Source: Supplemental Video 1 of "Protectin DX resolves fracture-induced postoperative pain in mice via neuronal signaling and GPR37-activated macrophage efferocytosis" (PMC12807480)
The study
The authors use a mouse model of pain after tibial fracture surgery to test protectin DX (PDX), a lipid mediator made from the omega-3 fatty acid DHA. In cultured macrophages they test whether PDX affects calcium signalling and the uptake of particles.

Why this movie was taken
It is the vehicle control (PBS, no PDX) of a live imaging experiment; a companion movie shows PDX-treated cells. The cells are peritoneal macrophages in culture, from C57BL/6 mice according to the matching figure. Green is the calcium indicator Fura-8 AM, used to report intracellular calcium. Red is pHrodo Red zymosan, particles whose dye is activated in acidic phagosomes. Single panel, both colours merged. The printed clock runs from 0 to 57 min over 20 frames, so about 3 min apart if evenly spaced. Scale bar 20 µm. The exact moment of adding zymosan relative to the first frame is not clear from the text.

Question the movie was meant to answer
In PBS-treated macrophages, does the calcium signal change over about an hour with zymosan, are particles taken up, and how do any such events relate in time?

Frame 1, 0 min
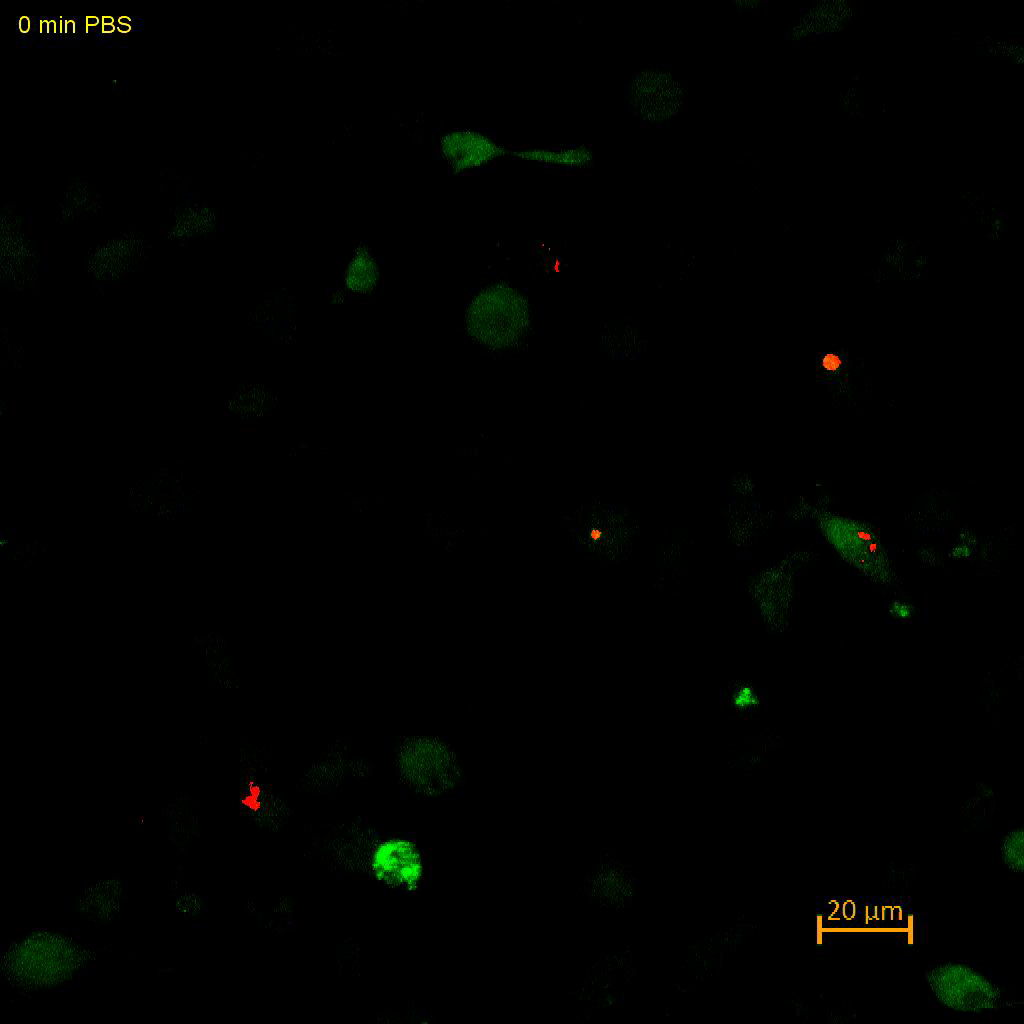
These peritoneal macrophages are professional phagocytes, and the experiment asks whether calcium rises in them as they engulf yeast-wall particles. In other work, zymosan binds receptors such as Dectin-1 and TLR2. Dectin-1 signals through Syk and PLCγ, releasing calcium from the ER and opening store-operated channels, while actin wraps the particle. The phagosome then fuses with endosomes and lysosomes and its proton pump acidifies it, so pHrodo should report maturation a little after engulfment.

At the start, most macrophages appear to be near resting calcium, with dim, even Fura-8 signal in both round and elongated cells, one of which has a long process. Because this is a single intensity, differences between cells may also reflect dye loading or thickness. One rounded cell is much brighter and patchy, which could mean high calcium, dye trapped in organelles or a stressed cell.

Uptake has probably already begun: a spindle-shaped macrophage holds pHrodo-bright particles within its outline, consistent with acidic phagosomes. Other pHrodo spots lie on or beside very faint cells, so they may be inside poorly loaded macrophages or be weakly fluorescent particles still outside. Time zero is therefore not a particle-free baseline, and later calcium changes must be judged cell by cell.

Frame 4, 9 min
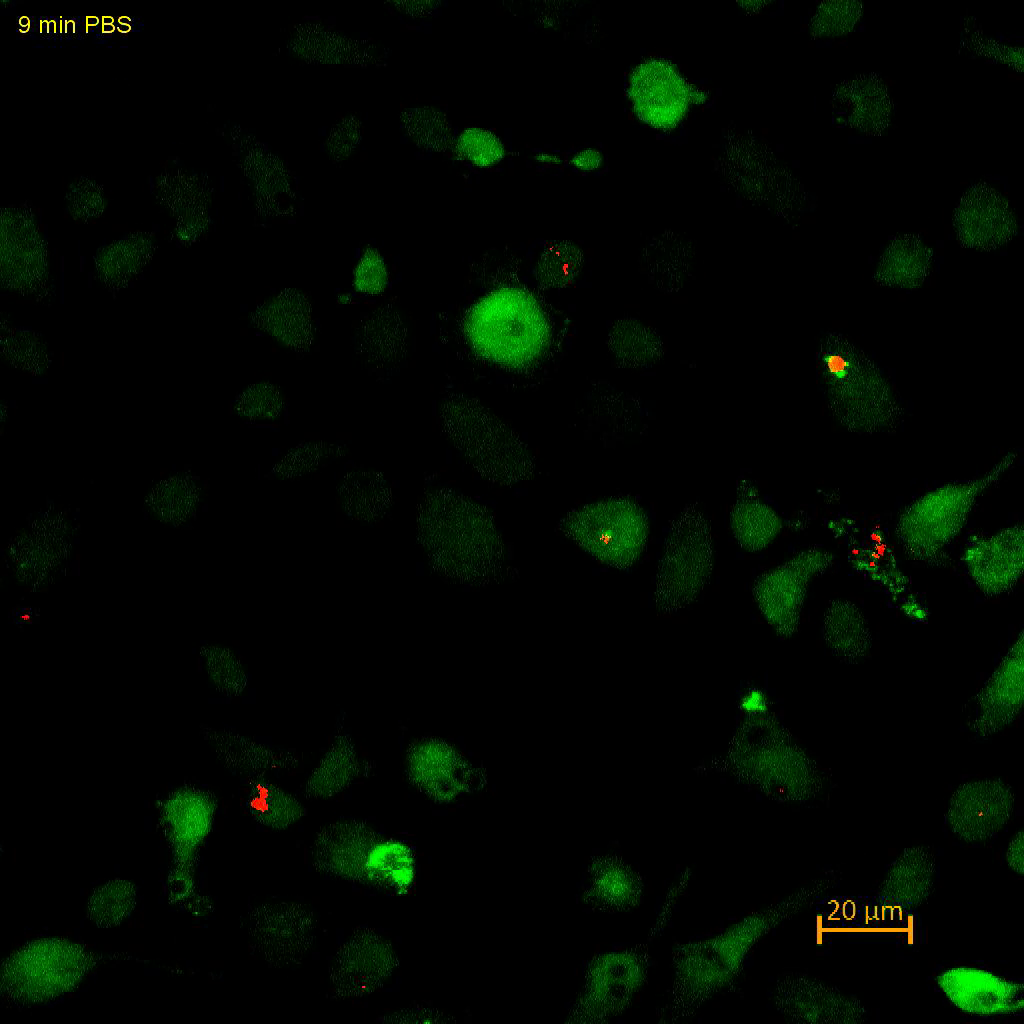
Fura-8 signal climbs steadily in nearly all the macrophages over these 9 min, including many without visible pHrodo particles. A shared calcium rise through soluble or contact signals from zymosan is possible. So is continued cleavage and trapping of the AM dye, which would explain cells emerging from near-darkness. Brightness alone cannot decide, and Fura-8 can even dim with calcium at some excitation wavelengths.

Two large round macrophages outpace the rest. The central one brightens about eightfold and shows a small Fura-8-excluding compartment from about 6 min, so an early calcium rise around an engulfed, not yet acidic particle is possible.

The spindle-shaped phagocyte behaves differently. It brightens sharply by 3 min, stays bright at 6 min, then by 9 min has lost its diffuse signal, leaving Fura-8 puncta and pHrodo particles. Falling calcium should not erase the cell body while neighbours brighten. Its membrane probably ruptured and released cytosolic dye, perhaps after calcium overload, leaving dye in organelles.

Several earlier ambiguous particles now lie within macrophage outlines, supporting uptake before time zero. Only a few small pHrodo spots are new, so the widespread Fura-8 rise does not track acidification.

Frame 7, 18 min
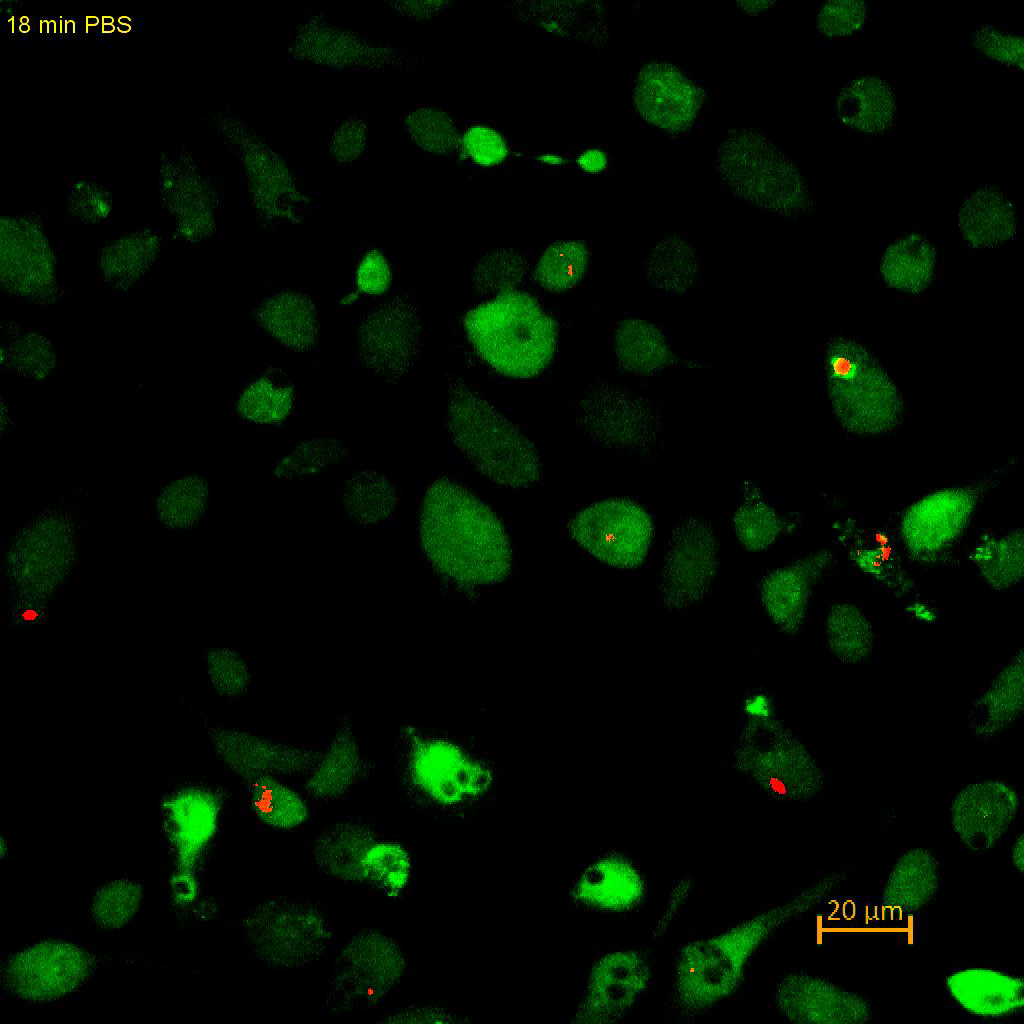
The macrophages now differ more from one another on top of the shared slow Fura-8 rise. One rounded cell falls back after 9 min, then brightens abruptly between 15 and 18 min, while another cell packed with dark vacuoles climbs steadily. The two early bright round cells diverge: the upper one falls to about half its 9 min peak by 15 min, while the central one stays on a plateau. Dye trapping alone cannot explain falls and rebounds, so some cells probably undergo real calcium changes, although rounding or focus could contribute.

Several macrophages have gained round, Fura-8-excluding compartments or notches at their margins. Their size of a few micrometres fits zymosan in cups or young phagosomes that are not yet acidic, but macropinosomes or vacuoles would look alike.

Acidification proceeds separately. In two dim macrophages, one at the left margin and one at lower right, a faint pHrodo speck grows progressively to a spot about 3 µm across, without a matching calcium surge at this 3 min sampling. In the lower-right cell the first speck lay inside a small dark compartment, as expected of a maturing phagosome. pHrodo also persists in the collapsed phagocyte, so its phagosomes probably stayed sealed and acidic despite the apparent loss of cytosolic dye.

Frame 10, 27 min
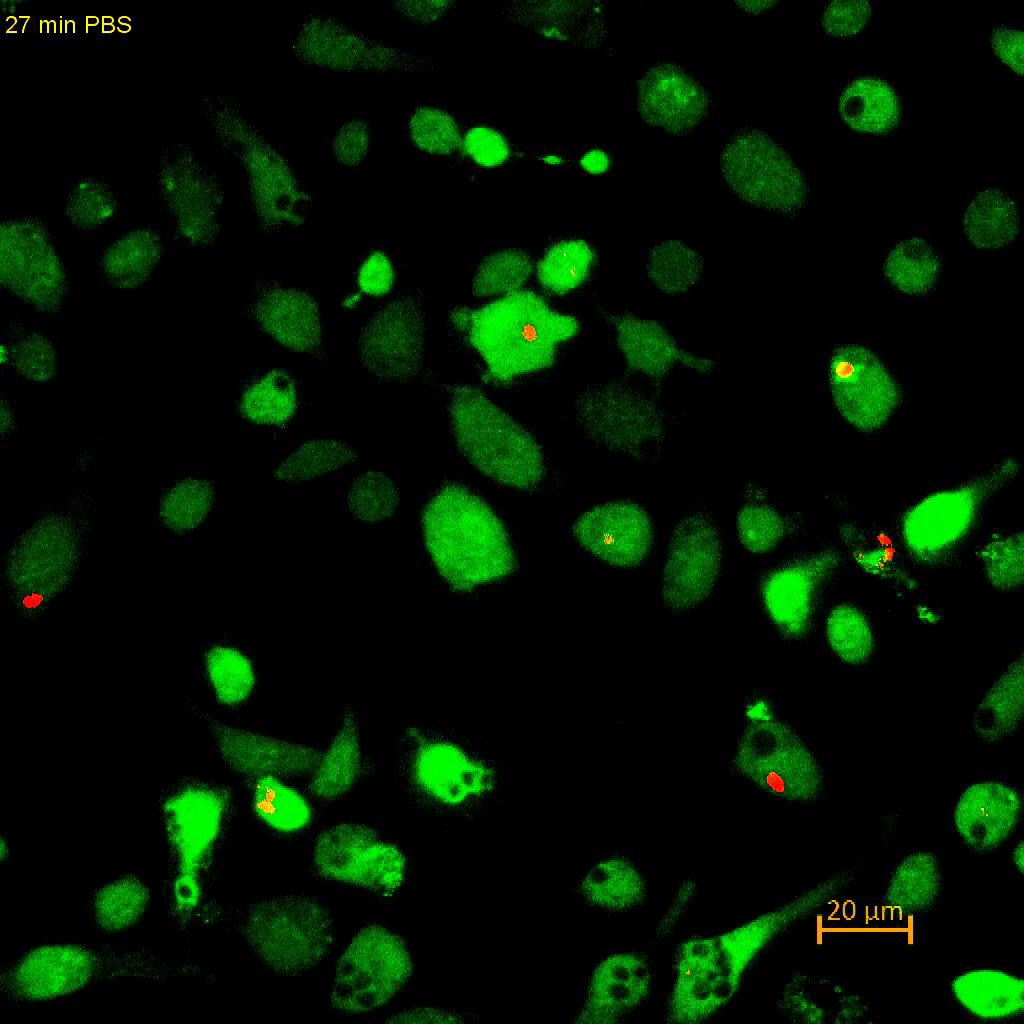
A few macrophages now carry uptake through to acidification. In the large central cell, the round Fura-8-excluding compartment present since about 6 min gains pHrodo signal by 21 min, and the spot then enlarges to about 3 µm. If it formed as a phagosome, it stayed unlit for roughly 15 min. This supports the earlier reading that at least some dark compartments are young phagosomes awaiting acidification. Elsewhere, a marginal notch becomes enclosed by cytoplasm, as expected of a closing cup, and two cells accumulate clusters of dark compartments. One of these two loses its small pHrodo speck by 24 min while still intact, so early acidity may be lost, or the particle left focus.

The central macrophage brightens as pHrodo appears and pushes out broad protrusions by 27 min, but its largest rise came within the first 9 min. Calcium could therefore act before or during acidification. Elsewhere, a calcium-conducting channel supports phagosome maturation in efferocytosis (PMC9184625), but this sequence does not show cause. Surges are not tied to pHrodo: one rounded cell without visible particles brightens sharply between 24 and 27 min, while another bright at 18 min dims by 21 min yet stays intact, which suggests a real calcium transient.

A second macrophage brightens by 24 min, then leaves only puncta at 27 min. This repeats the probable overload-and-rupture sequence, here without visible acidic particles.

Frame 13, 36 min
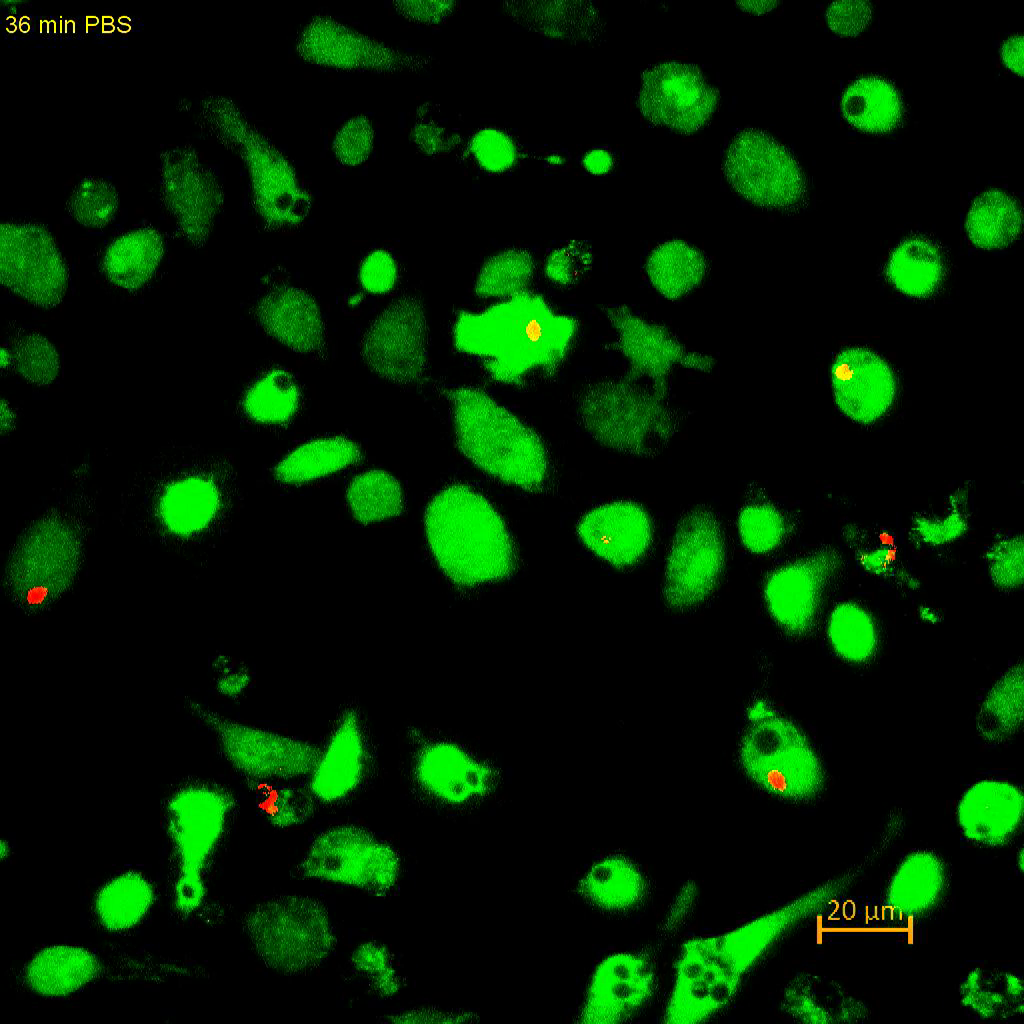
The macrophages are now dying in numbers while survivors' Fura-8 signal climbs further. Seven collapse to dim, punctate remnants between 30 and 36 min. In the clearest sequence, a round cell at intermediate brightness at 27 min doubles by 30, stays bright at 33 and is emptied by 36. Most of the others were already bright, fitting calcium overload followed by membrane rupture, but one filled with dark compartments collapses after only a gradual climb that never saturates. Only two of the seven held visible pHrodo when they failed, so acidic cargo is not required, and it persists in their remnants.

Many survivors brighten together around 33 min, too abruptly for dye trapping alone. ATP leaking from ruptured cells could drive this through P2 receptors, but that is a guess. Saturation hides further rises in the brightest cells.

New acidification has stalled: no clear new pHrodo spot forms, although the left-hand phagocyte's cargo keeps enlarging. The small pHrodo speck in the elongated, vacuole-rich macrophage disappears by 33 min. Many dark compartments stay unlit for longer than the central phagosome took, so some are probably vacuoles or arrested phagosomes.

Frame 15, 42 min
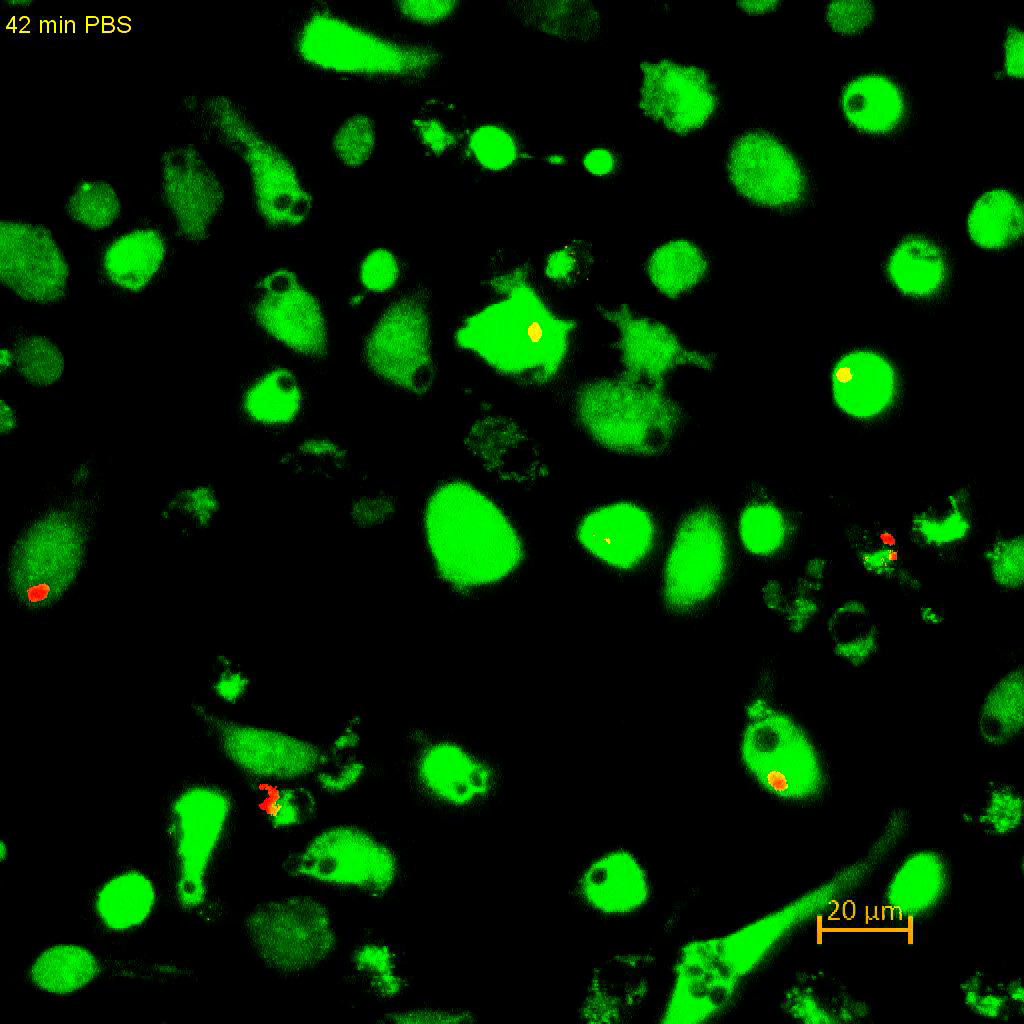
Membrane failure spreads faster, with about ten more macrophages reduced to dim patches or puncta: two by 39 min and roughly eight by 42. Near the central phagocyte, one large macrophage surges at 39 and is emptied by 42, repeating the overload-then-rupture order. Two less bright neighbours brighten more modestly before they are lost, so saturating Fura-8 is not essential, or its peak is briefer than 3 min. Losses among neighbours suggest a local signal or shared stress, including phototoxicity. One of the ten had carried a tiny pHrodo speck that faded as its Fura-8 saturated; the others show no visible pHrodo, and all five larger or brighter intact pHrodo-positive cells survive.

Calcium need not rise irreversibly: one macrophage brightens at 39, then falls back by 42 while intact, probably a true transient. Others are still climbing, and one large bright cell gains about 15% in apparent area, perhaps losing volume control.

Uptake probably continues: one macrophage's cytoplasm completes a rim around a dark compartment, and another gains one at its tip as it brightens. Neither has acidified. No clear new pHrodo spot appears, but the acidic patch in the clumped remnant spreads by about a quarter, so its cargo may stay sealed and acidic, or be settling into focus.

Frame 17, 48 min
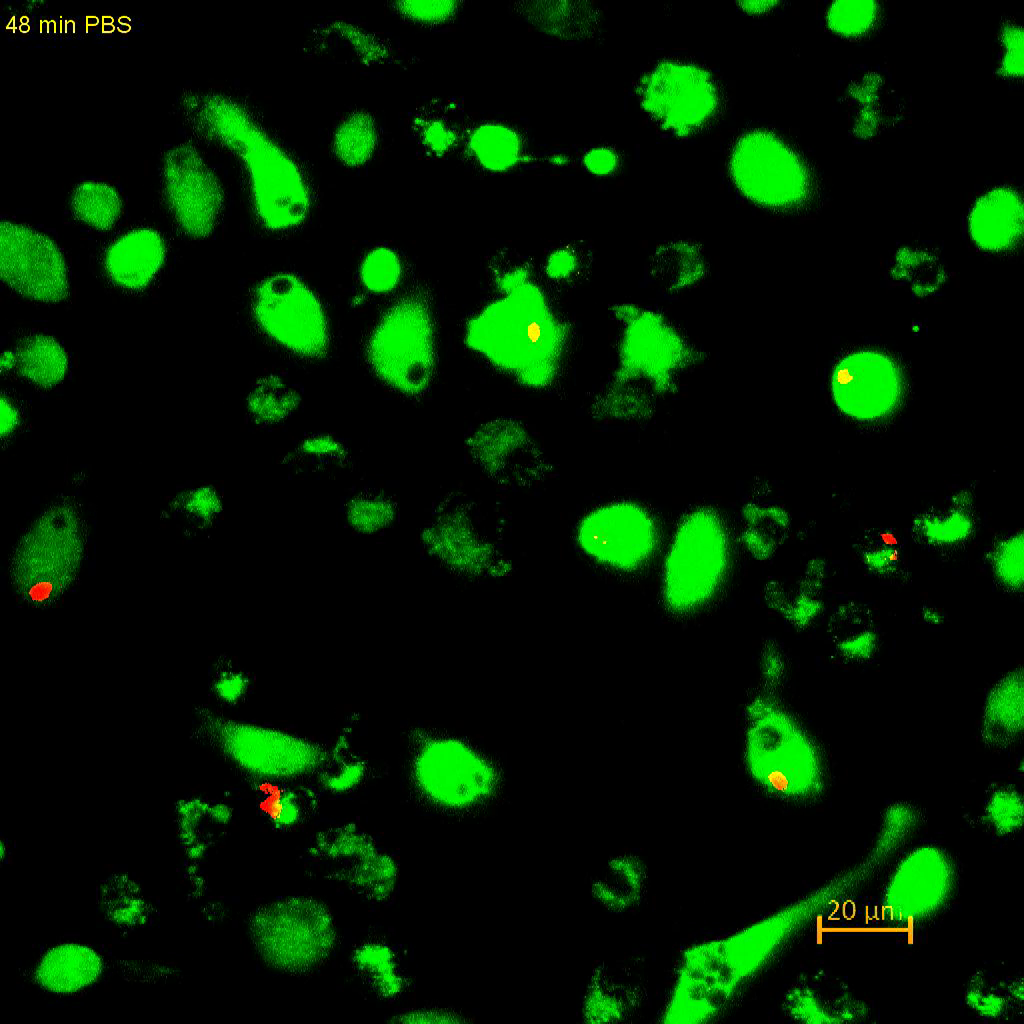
Membrane failure remains the dominant event: about twelve more macrophages lose their cytosolic Fura-8, four by 45 min and eight more by 48. One large, bright macrophage leaves a dim, nearly full-sized ghost at 45 that becomes a smaller, clumped remnant by 48, so dye escapes before the cell body collapses, as expected for lytic rupture. Near the older pHrodo-rich remnant, a vacuole-bearing macrophage brightens at 45 and is emptied by 48, repeating overload then rupture. Two moderately bright cells empty while still climbing, without an obvious spike, so the trigger remains unsettled.

Many survivors brighten together, including several elongated cells, consistent with a shared calcium rise. The left-hand pHrodo-positive spindle instead brightens to 45, then drops by about a quarter by 48 while intact, probably a calcium fall, and gains a dark compartment, a possible new phagosome or vacuole.

No lost cell held visible pHrodo, and all five intact pHrodo-positive macrophages persist. That number is too small to claim protection, since earlier pHrodo-positive cells died. No convincing new acidification accompanies the calcium rise. Old cargo diverges: pHrodo spreads further in the clumped remnant but shrinks in the first ruptured spindle's remnant.

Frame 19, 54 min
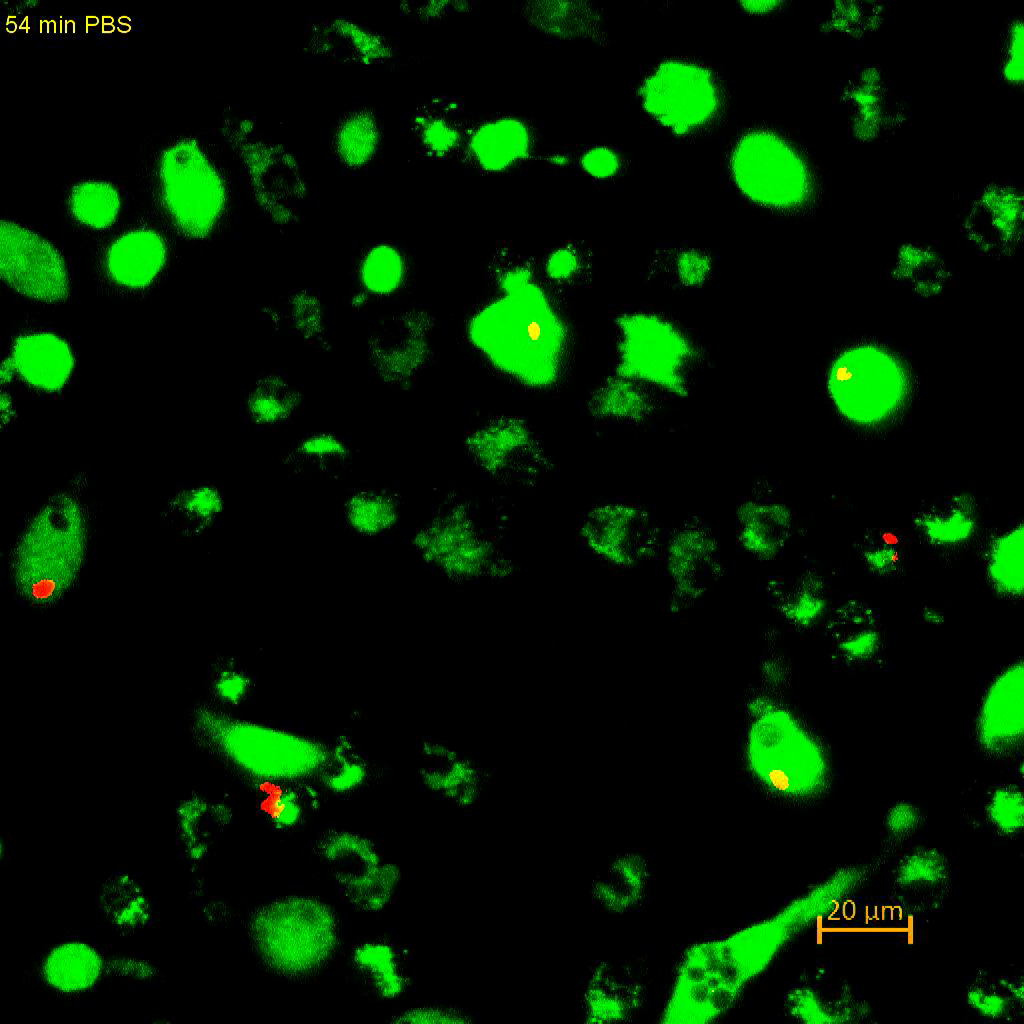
Lytic death keeps claiming macrophages, with about eleven more losing cytosolic Fura-8 in 6 min. One bright cell passes through a dimmer, mottled, full-sized stage at 51 before shrinking to a punctate remnant at 54, again placing dye escape before collapse. Two vacuole-bearing neighbours of the central phagocyte are still bright at 51 and emptied by 54, without their dark compartments ever lighting with pHrodo.

The intact cell with two tiny pHrodo specks also dies. Its pHrodo had been dwindling since about 27 min; only a trace is left by 51, and none remains at 54. Its weak acidic compartments may have lost their pH gradient before rupture, although saturated Fura-8 could mask such small specks until the cell empties. The larger cargo in older remnants persists. This further weakens any idea that acidic cargo protects.

Calcium probably keeps rising in survivors: two dim cells on the left brighten stepwise to near saturation. The central phagocyte retracts its protrusions and the round pHrodo-positive cell swells slightly, suggesting cytoskeletal and volume changes. No clear new phagosome acidifies; the lower-right spot looks different mainly because overlapping Fura-8 brightens.

